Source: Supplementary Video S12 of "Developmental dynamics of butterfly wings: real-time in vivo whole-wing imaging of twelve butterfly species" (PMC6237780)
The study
The authors film whole wings of living pupae of twelve butterfly species to document how wing tissue and colour pattern change during pupal life. In the forewing-lift method, the right pupal forewing is lifted with forceps within 30 min of pupation, and the exposed wing surfaces are covered with transparent plastic wrap.

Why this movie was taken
It extends the survey beyond nymphalids to a lycaenid, Zizeeria maha (subspecies argia, from Osaka). One operated pupa is seen in a single view: the lifted forewing, at the right, shows its ventral side, and the hindwing exposed on the body shows its dorsal side. It is ordinary colour photography with a digital single-lens reflex camera, with no stain or fluorescent marker; colours are those of the tissue itself. One still was taken every minute, starting within 1 h after pupation, and compiled as a time lapse. No clock or scale bar is visible in the first and last frames; the scale is not given.

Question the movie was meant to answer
How do the tissue, outline and colouring of the ventral forewing and dorsal hindwing change over pupal development, and when and where does each change occur?

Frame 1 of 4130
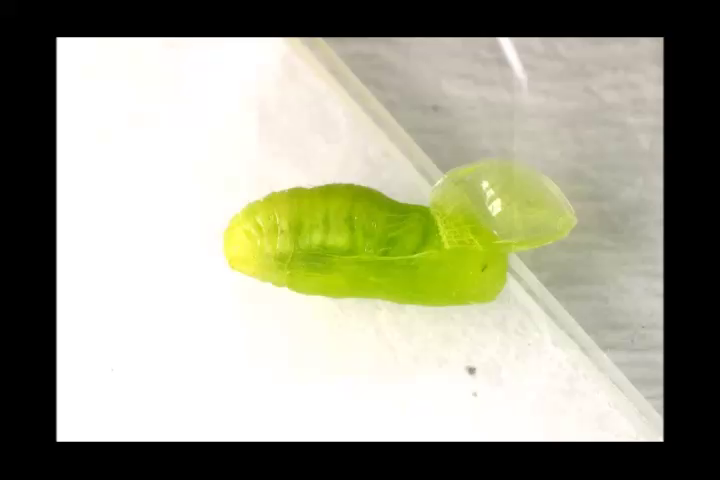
The system is a living *Zizeeria maha* pupa whose wings are still undifferentiated epithelium. Each wing is a flattened sac of two epithelial sheets, dorsal and ventral, supplied by tracheae and hemolymph running through lacunae between them. In butterflies generally, some of these epithelial cells become scale precursors; each grows a flat cuticular extension and later fills it with pigment, its colour set by positional signals received earlier. Normally the forewing hides the hindwing. Lifting it exposes the ventral forewing and dorsal hindwing, so the movie can test when each surface changes size and outline, turns opaque and acquires colour.

At this moment, within about an hour of pupation, neither wing shows any adult pattern. The lifted forewing is a smooth, nearly transparent lobe, as expected before scales and pigment exist, and it remains joined to the thorax at its base, where a fine ladder of pale lines may be stretched tracheae or folded hinge cuticle. The body is green, grading to yellow at the abdomen tip, probably from hemolymph and fat body pigments seen through fresh, untanned cuticle, and the abdominal segments are distinct. The hindwing, lying against the thorax and anterior abdomen, is so clear that its margin is hard to separate from the tissue beneath. Whether the detached-looking forewing stays perfused cannot be judged yet.

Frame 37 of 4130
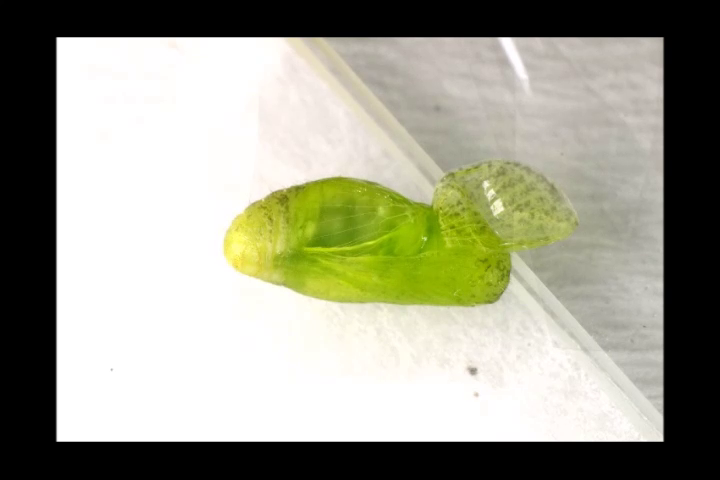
The pupa first finishes spreading its appendages, then begins to tan its new cuticle. Over about the first twelve frames, the hindwing extends backward over the anterior abdomen, carrying a fan of fine lines from its base that are probably tracheae, while the segments behind it crowd together. Such expansion after ecdysis is usually hydraulic, so abdominal contraction probably drives hemolymph into the wing. Its margin was hard to find earlier partly because the wing was still short. The lifted forewing keeps nearly the same outline.

Dark flecks then spread quickly late in the interval across the head and thorax, posterior abdomen and forewing, but hardly on the hindwing. This is probably melanization of the pupal cuticle, not adult pattern: scales cannot have formed yet. The hindwing's normally covered cuticle probably lacks the fleck pattern; the forewing's flecks may lie on its far, dorsal cuticle, seen through clear tissue. They do not prove perfusion.

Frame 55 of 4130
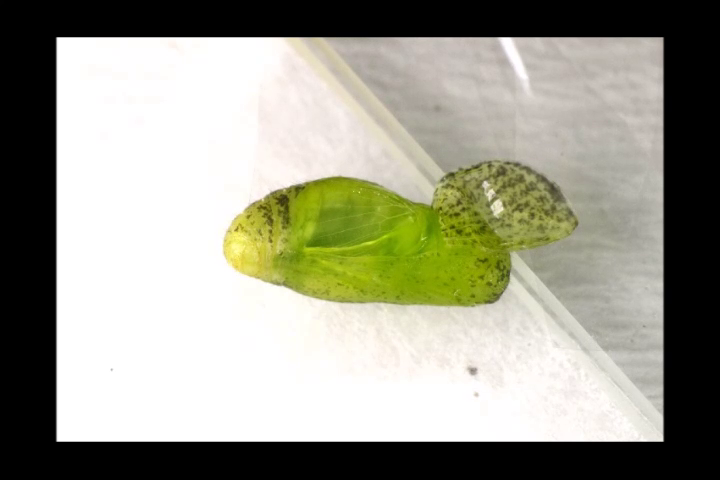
The pupa is now mainly tanning its cuticle, and the hydraulic shaping has ended: the hindwing keeps its outline and its fan of fine lines over these 18 frames. Existing flecks on the forewing, thorax, head and posterior abdomen darken in place, while fainter ones emerge along the previously plain flank. Most of the change comes before frame 49, then slows.

Fixed, gradually darkening spots suggest that the epidermis had already set their positions. In insects generally, epidermal cells supply dopamine-derived precursors, which laccase oxidizes in the cuticle after ecdysis; local differences in supply or enzymes probably make the flecks here. Wound melanization is unlikely to explain them, since they are not concentrated at the forewing hinge.

The hindwing stays clear although it too is uncovered, so exposure alone does not trigger flecking. The forewing flecks look softer than those on the head, which modestly supports their lying on its far, dorsal cuticle. Neither wing shows adult pattern.

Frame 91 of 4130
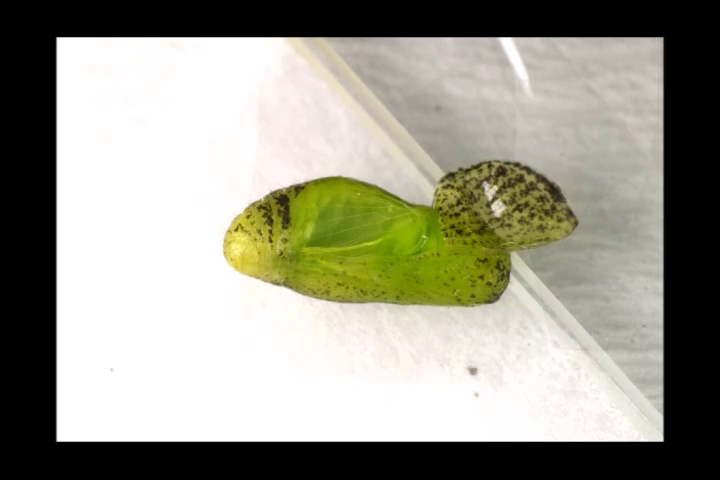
The pupa is now tanning the whole of its outer cuticle, not just the flecks. The flecks continue to blacken in place, and between them the cuticle of the head, thorax, flank and lifted forewing turns gradually from green to olive; the posterior abdomen also loses its bright yellow. The hindwing and the area around its base stay clear green, so this shift is not simply a lighting change.

Two processes probably overlap: black melanin in the flecks, and paler quinone tanning that cross-links cuticle proteins between them. In other insects, N-acyldopamines feed this second route and stiffen the cuticle.

The sharp border at the hindwing base fits a difference set by the epidermis: surfaces normally covered by the forewing probably make thin, little-tanned cuticle. That leaves the hindwing a clear window but probably less protected from water loss. Both wings keep their outlines, and the hindwing's fan of lines persists, with no adult pattern yet.

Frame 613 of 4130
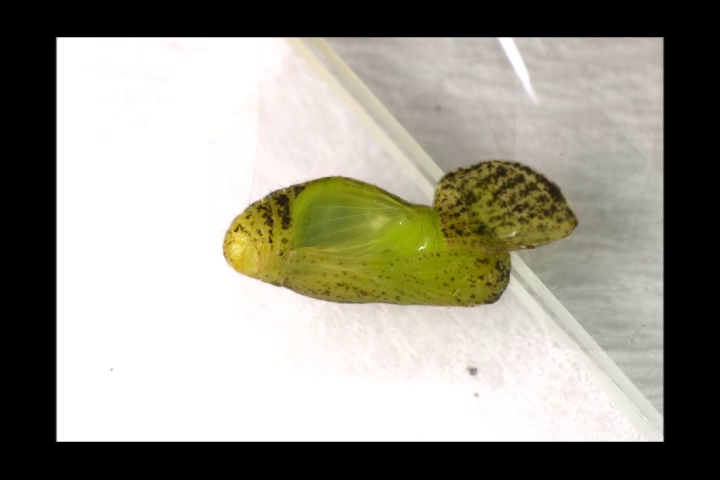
The pupa finishes most of its visible tanning early in this interval and then enters a slow phase. The flank, head and forewing cuticle shift from olive toward yellow-brown mainly before frame 265, and change only slightly over the several hundred frames that follow. The flecks keep their positions, as expected of pigment locked into hardened cuticle.

The hindwing stays almost untanned, but its blade becomes a more even, greyish green, set off from a brighter green rim. The greyish area also reaches farther back, by roughly a tenth of the blade's length by frame 265, then holds. Green hemolymph or fat body has probably shifted from beneath the blade, or the epithelium is pulling away from the pupal cuticle; a photograph cannot separate these. The rim may be peripheral tissue outside the future adult margin, but that is a guess.

The forewing keeps its outline and looks greener near its centre. This could be hemolymph inside it, though earlier glare hid this area, so perfusion remains unproven. Neither wing shows adult colour; any scale precursor development would be invisible at this scale.

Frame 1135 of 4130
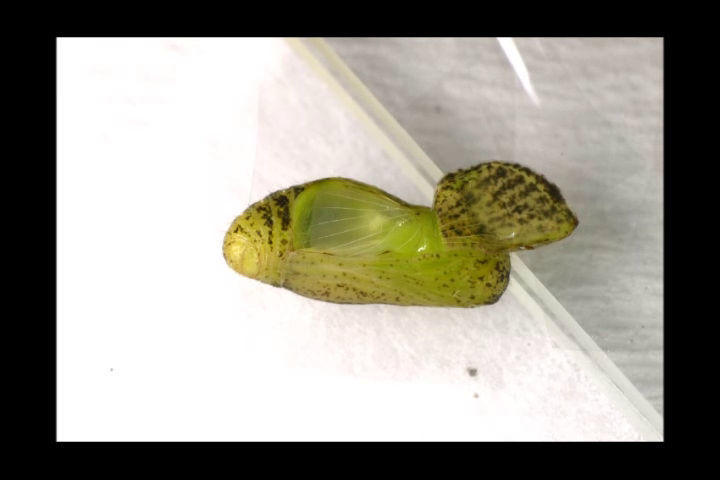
The hindwing epithelium is probably coming free of its pupal cuticle and being reshaped at its margin, while the tanned body shell changes little. The blade becomes milkier, and by about frame 700 its distal edge shows as a sharp border with a darker strip between it and the green rim. This border then moves by only about one percent of the blade's length, so it becomes visible mainly because the tissue turns hazier, not because it travels far. From about frame 1050 a fainter line nearer the case begins to creep inward toward it. The case itself stays put, which makes the rim more likely cuticle or abdomen than peripheral wing tissue.

In the forewing of this species, the ventral and dorsal epithelia withdraw from the margin separately, probably by physical shrinkage, the dorsal sheet after apolysis (PMC8320941). The two lines here could be two such edges, but cell sheets are not resolved and the fainter one could be a trachea. The probable tracheae within the blade turn whiter and sharper, perhaps from more gas or a better view through the tissue.

In the forewing, green begins to collect along the margins near the base and tip while flecks near the base blur. Fluid could be filling a space left by withdrawing tissue, but changed contact with the wrap could do the same. Neither wing has adult colour.

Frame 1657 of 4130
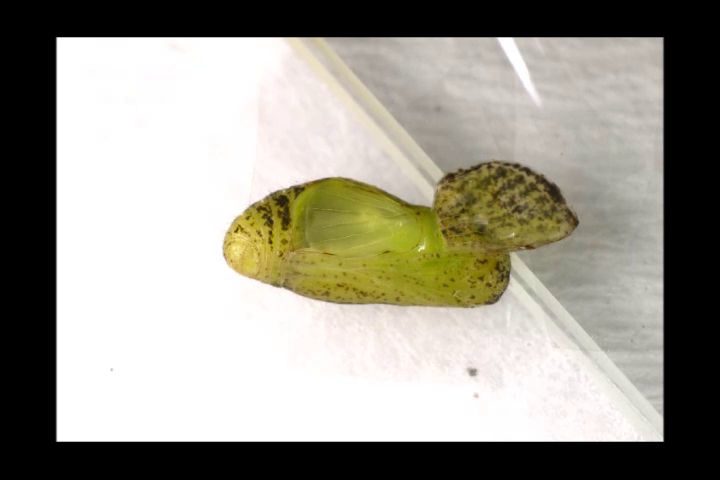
The hindwing's two epithelial sheets probably meet at a common edge in this interval, settling the wing's margin before it thickens. The distal border of the blade stops holding still and steps outward between about frames 1317 and 1400, narrowing the strip beside the stationary case by about a quarter to a third. It meets the fainter line that was creeping inward, and the two become a single pale edge. In the forewing of this species, the ventral sheet first shrinks, then expands to meet the still shrinking dorsal sheet, and the joined edge appears as a whitish outline (PMC8320941). The match makes coalescence the likeliest reading, although the sheets are not resolved here. A looped, probable trachea near the wing base also slides toward the body from about frame 1320, as if relaxed or pushed by the moving tissue.

Afterwards the blade shifts gradually from grey-green to an even, milky yellow-green and its tracheae look fainter and more broken, so the tissue above them may scatter more light. Fat body moving beneath the wing could also account for the colour.

The lifted forewing changes at its margin at nearly the same stage: a green strip inside its leading edge strengthens until about frame 1400, then is lost between about frames 1470 and 1540, leaving grey-buff cuticle. Fluid probably left the marginal space, so the forewing may be remodelling too; loss of fluid or viability is the alternative. Neither wing shows adult colour.

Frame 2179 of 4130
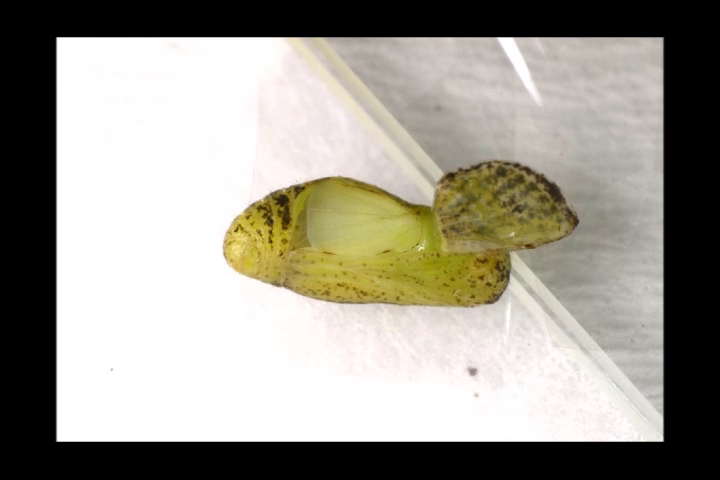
The hindwing is becoming a light-scattering tissue, which probably marks scale outgrowth across its epithelium. The blade whitens gradually, first most clearly in its distal part, then more quickly after about frame 2092, until pale cream covers nearly all of it and only the base stays greener. The earlier pale distal line becomes the edge of this opaque sheet. Its position barely changes, so remodelling of the margin has nearly stopped while the tissue itself keeps changing.

In other butterflies, scale precursors extend actin-supported projections and then deposit chitin-rich cuticle; dense arrays of unpigmented scales scatter light. In this species, whitening after the two sheets join has been read as a sign that scales have elongated (PMC8320941). Individual scales are not resolved here, and fat body behind the wing could add whiteness, but the sharp limit at the blade's edge favours the wing tissue.

The lifted forewing does not whiten this way. Yellow-green patches persist centrally, beside clearer areas near its base and edge, so its development may be delayed or impaired. The head end also loses green, perhaps through fat body or hemolymph redistribution. Neither wing shows adult pigment.

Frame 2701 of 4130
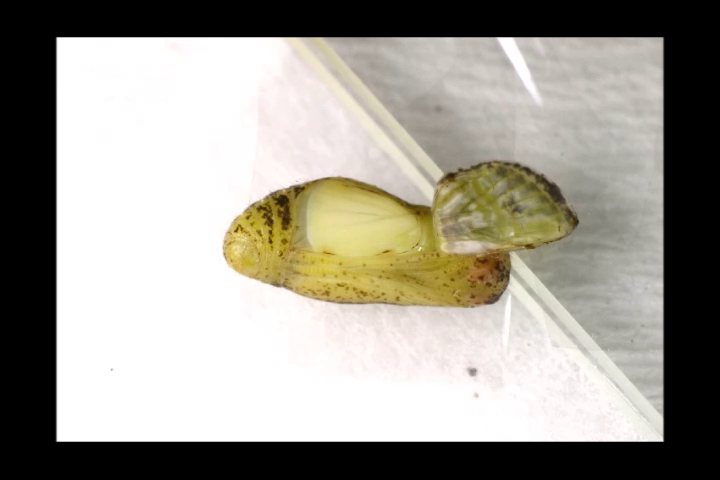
The pupa is probably beginning to pigment its adult eye while its hindwing scales continue to mature. A patch on the side of the head, where the compound eye should lie, deepens gradually from faint orange to red-brown by frame 2701, while the neighbouring cuticular flecks stay put. In other insects, ommatidial pigment cells make ommochromes that optically isolate each unit; ommatidia are not resolved here.

The hindwing becomes opaque cream mainly before frame 2440, then changes little. Its earlier pale lines give way to darker vein lines, consistent with dense, light-scattering scales growing between veins. No adult wing pigment is visible.

The lifted forewing also reorganizes: from about frame 2440, branching green bands emerge among whitish panels, and its flecks become more obscured. The bands probably follow hemolymph channels along veins, with tissue clouding between them, so delayed development now seems likelier than failure. Gas or drying could also whiten the panels. The veiled flecks further support their far-side position.

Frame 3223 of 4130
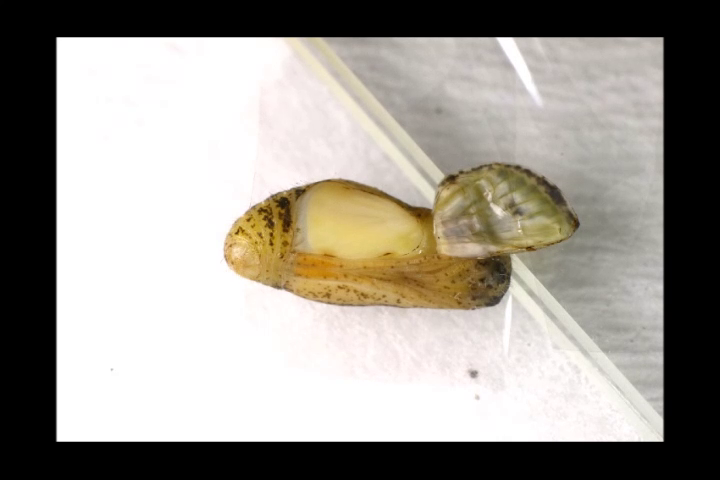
The pupa is darkening its eye, beginning to colour its antennae and losing green from its body, all signs that the adult inside is advancing. The eye goes from red-brown to nearly black by about frame 3049, then changes slowly, consistent with continued ommochrome build-up. An orange patch appears ventral to the distal hindwing from about frame 2960 and intensifies through 3223. It is split lengthwise into two narrow halves at the tips of the appendage cases, where the two antennae end, so it is probably the paired antennal clubs taking up pigment rather than fat body or gut waste. Dark streaks also strengthen among the other ventral appendages, perhaps as adult cuticle there begins to colour.

The hindwing and flank shift from yellow-green to warm cream and amber, mostly after frame 2962; the forewing stays grey-green, so lighting alone is unlikely. Many caterpillars' green combines blue bilin-binding proteins with yellow carotenoids, so bilin loss or dilution could unmask yellow. The hindwing still lacks dark scale pigment.

The forewing instead loses green near its base and gains a bright, mirror-like patch centrally from frame 3136, suggesting fluid loss, gas or wrap contact. This weakens the idea that it is simply delayed.

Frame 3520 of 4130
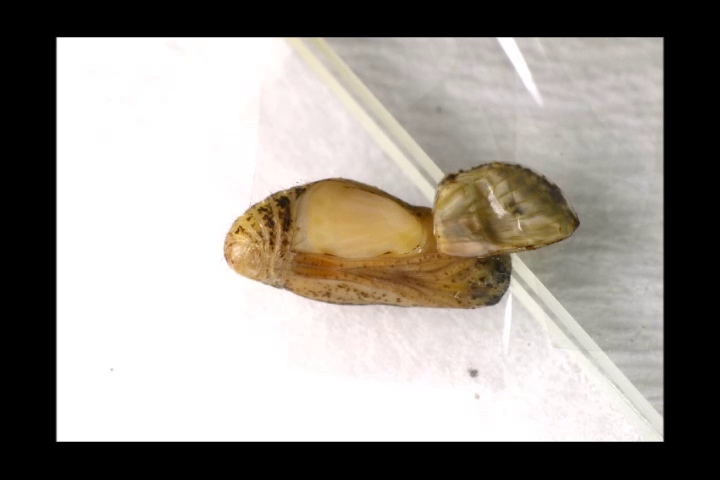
The hindwing may be starting its first visible scale colouring, together with a change in colour across much of the body. Its cream-yellow blade turns peach-buff, first along the side nearest the dorsal midline and then, after about frame 3371, toward the ventral edge; yellow lingers at the basal ventral corner. No dark margin appears, but by the end a few faint yellowish patches are left just inside the distal edge. In other butterflies, pale or reddish pigments usually precede melanin, so these patches could be the first hint of marginal pattern.

The antennal clubs brown and become finely cross-banded, as if each antennal segment is now colouring separately. The abdomen also loses yellow, and the forewing drifts from green to olive-brown. The background stays grey, so the shift is in the animal. Continued loss of green and yellow body pigments, or phenol oxidation in hemolymph, could explain it. Another forewing-lifted pupa of this species also warms from cream to buff before its wing spots darken, so the change need not mean declining health.

The eye region looks mottled, with a yellowish patch opening inside the dark field, perhaps from overlying fluid or tissue rather than loss of eye pigment.

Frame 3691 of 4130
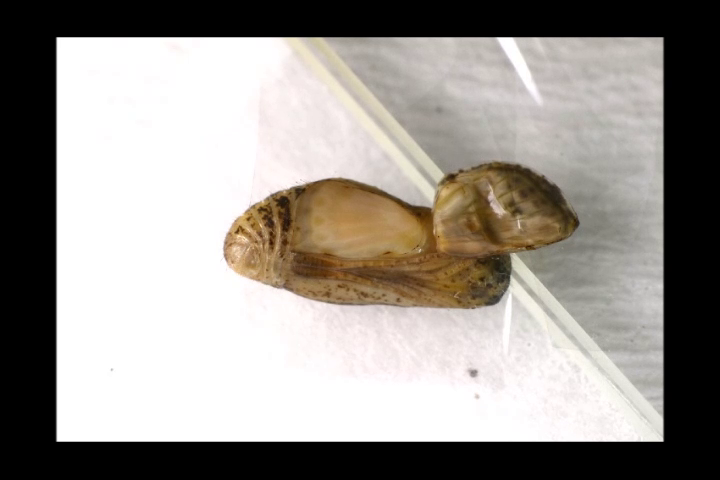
The hindwing is beginning to show its marginal pattern while the pupa keeps browning and losing yellow across nearly all its tissues. The blade shifts gradually from yellow-peach to a duller pinkish buff, and three yellowish spots just inside the distal edge become distinct by about frame 3605 as the blade around them changes. Beyond them, the distal border begins to darken more than the blade from about frame 3655, and by frame 3691 dusky patches lie along it. Spots at regular intervals inside a darkening border are probably pattern elements, laid out before the spots have turned dark, rather than residual fluid.

The antennal clubs brown further and pale and dark segments start to alternate along the antennal shaft. The abdomen turns from yellow to tan and the flank greys. The lifted forewing goes from olive to brown, most clearly near its base and ventral edge, while dark blotches remain distally. Phenol oxidation or loss of carotenoids and bilins could add a shared brown trend, but ordered darkening at the margin favours normal development over declining health.

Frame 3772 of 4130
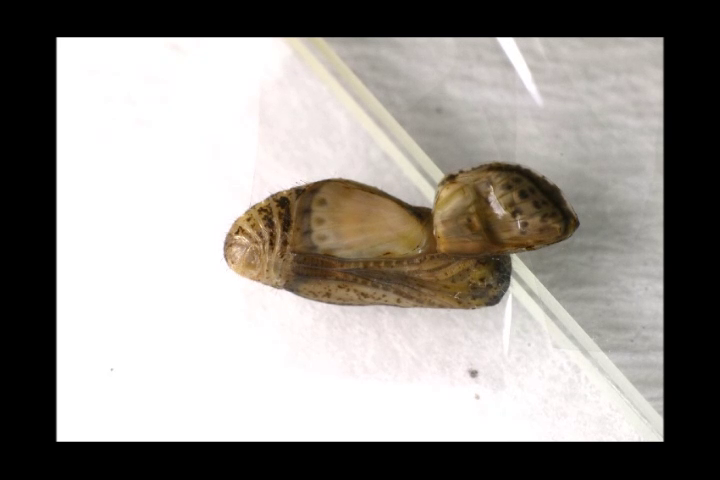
The wings are now melanizing their adult scales in an ordered pattern. The hindwing's distal border leads, growing steadily duskier from the start of the interval, and the spots just inside it follow, darkening in place from about frame 3710; both strengthen through frame 3772, while the central blade stays pale buff. The pale surrounds of the spots remain, so neighbouring groups of scales already differ.

The lifted forewing also resolves discrete dark spots across its distal half, strongest by frame 3772, so its scale cells were probably alive and patterned despite the operation.

In other butterflies, melanin comes late: scale cells with the right earlier identity express enzymes such as tyrosine hydroxylase and Dopa decarboxylase, and precursors oxidize in the scale cuticle. That would explain why fixed positions darken within roughly 80 frames. Beside the hindwing, the pale and dark bands along the antenna gain contrast on the same schedule.

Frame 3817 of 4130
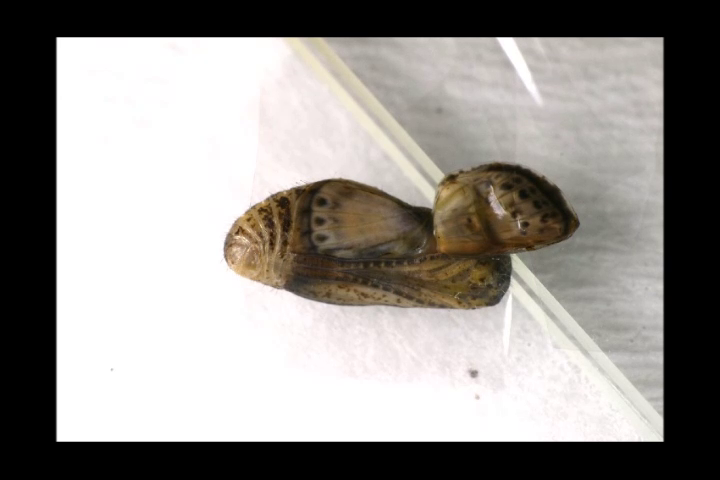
The adult scales are now melanizing in successive groups, the marginal pattern first and the rest of the hindwing blade after it. The row of distal hindwing spots goes from dusky to nearly black by about frame 3802, each keeping a pale surround, while the border band deepens. Grey then spreads into the blade from the wing base and both edges, fastest after about frame 3809, and thin dark lines sharpen along the veins. The central blade lags and stays buff-orange.

This order suggests that scale cells differ in when, as well as whether, they make melanin; the pale surrounds probably contain scales that melanize late or little. The basal grey has a faint violet cast. In other lycaenids, blue comes from scale nanostructure above absorbing melanin, so this could be its onset, but colour alone cannot show that.

The forewing's distal spots also blacken, though its basal half barely changes, and the probable antennal bands gain contrast.

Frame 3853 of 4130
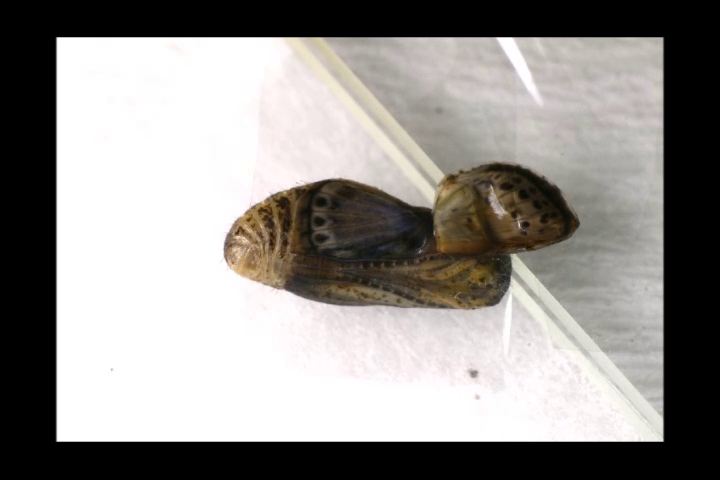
The hindwing's dorsal scales are completing the second melanin wave, which now exposes a blue-violet colour. Darkening advances from the base and edges into the central blade, whose buff-orange fades to brownish grey by about frame 3835 and keeps deepening at a nearly steady pace. Only the surrounds of the distal spots stay clearly pale, supporting the idea that their scales melanize later or less.

The violet strengthens at the wing base and extends distally between the veins as the blade darkens, so blue structural colour is now likelier than simple greying. In other lycaenids, layered, perforated chitin within the scale reflects blue, while melanin absorbs stray light that would wash it out. The nanostructure was probably built earlier and is being revealed, not assembled, within these few dozen frames.

The forewing's spots and pale basal half change little. Its pallor may be normal ventral ground colour, since the two exposed surfaces have different scale programmes, but slower development remains possible.

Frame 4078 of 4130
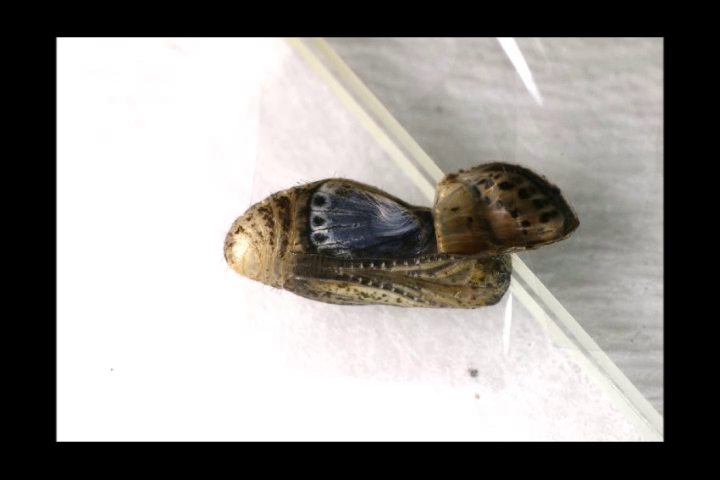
The adult is probably preparing to emerge: it finishes melanizing its hindwing scales, then the fluid around them gives way to air. The blade deepens to an almost black blue by about frame 3965 and then holds. A pale strip of fine strands, probably hair-like scales, appears along its dorsal edge and base by frame 4041, and between about frames 4068 and 4078 most of the blade turns silvery blue, with whitish spot surrounds and pale streaks.

This last change is too fast and widespread for new pigment. In an emperor moth, imaging shows liquid withdrawn from the leg and wing sheaths before eclosion (PMC8776771). In another blue lycaenid, liquid in the scale lattice shifts the colour, and drying restores it within seconds (PMC6308452), so air entering here would raise the refractive-index contrast with chitin and strengthen reflection. Melanin alone therefore does not unmask the full blue. The abdomen, ventral appendages and antennal bands brighten at the same time, fitting body-wide fluid loss.

The forewing browns and darkens until about frame 4040, then its base starts to pale; its glare patch shrinks and its spots sharpen, but it gains no blue, supporting a separate ventral scale programme.

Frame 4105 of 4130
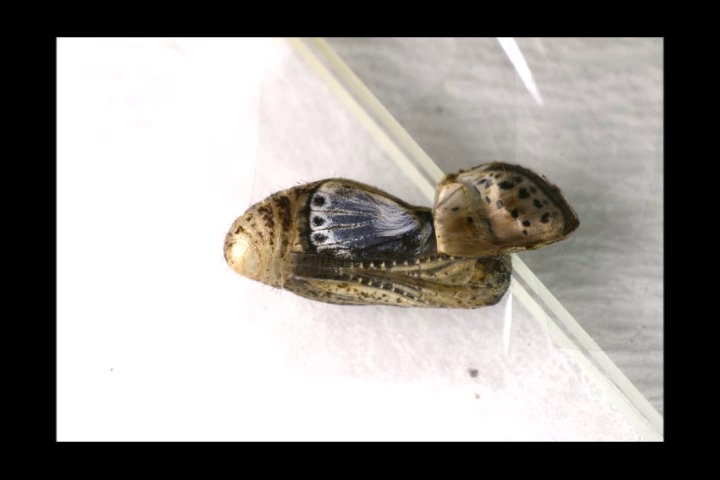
The pupa is still losing fluid from around its adult wings, and the drying now spreads across the lifted forewing. Its ground colour changes from wet brown to pale buff-grey, first between the distal spots by about frame 4087, then steadily through the middle and basal parts. The spots stay in place and stand out more sharply, so melanin has probably not been added; air between scales and beneath the cuticle would scatter light from the pale ground while the melanized spots still absorb it. The forewing therefore follows the same late step as the hindwing, but later.

The hindwing grows more silvery, mostly before frame 4087, and white edges sharpen around its spots and veins. The swirling basal lines whiten further and separate into fine strands, as expected of hair-like scales drying apart. The ventral edge stays dark, perhaps still wet. Both wings keep their folded pupal size and no split is visible, so eclosion has not begun.

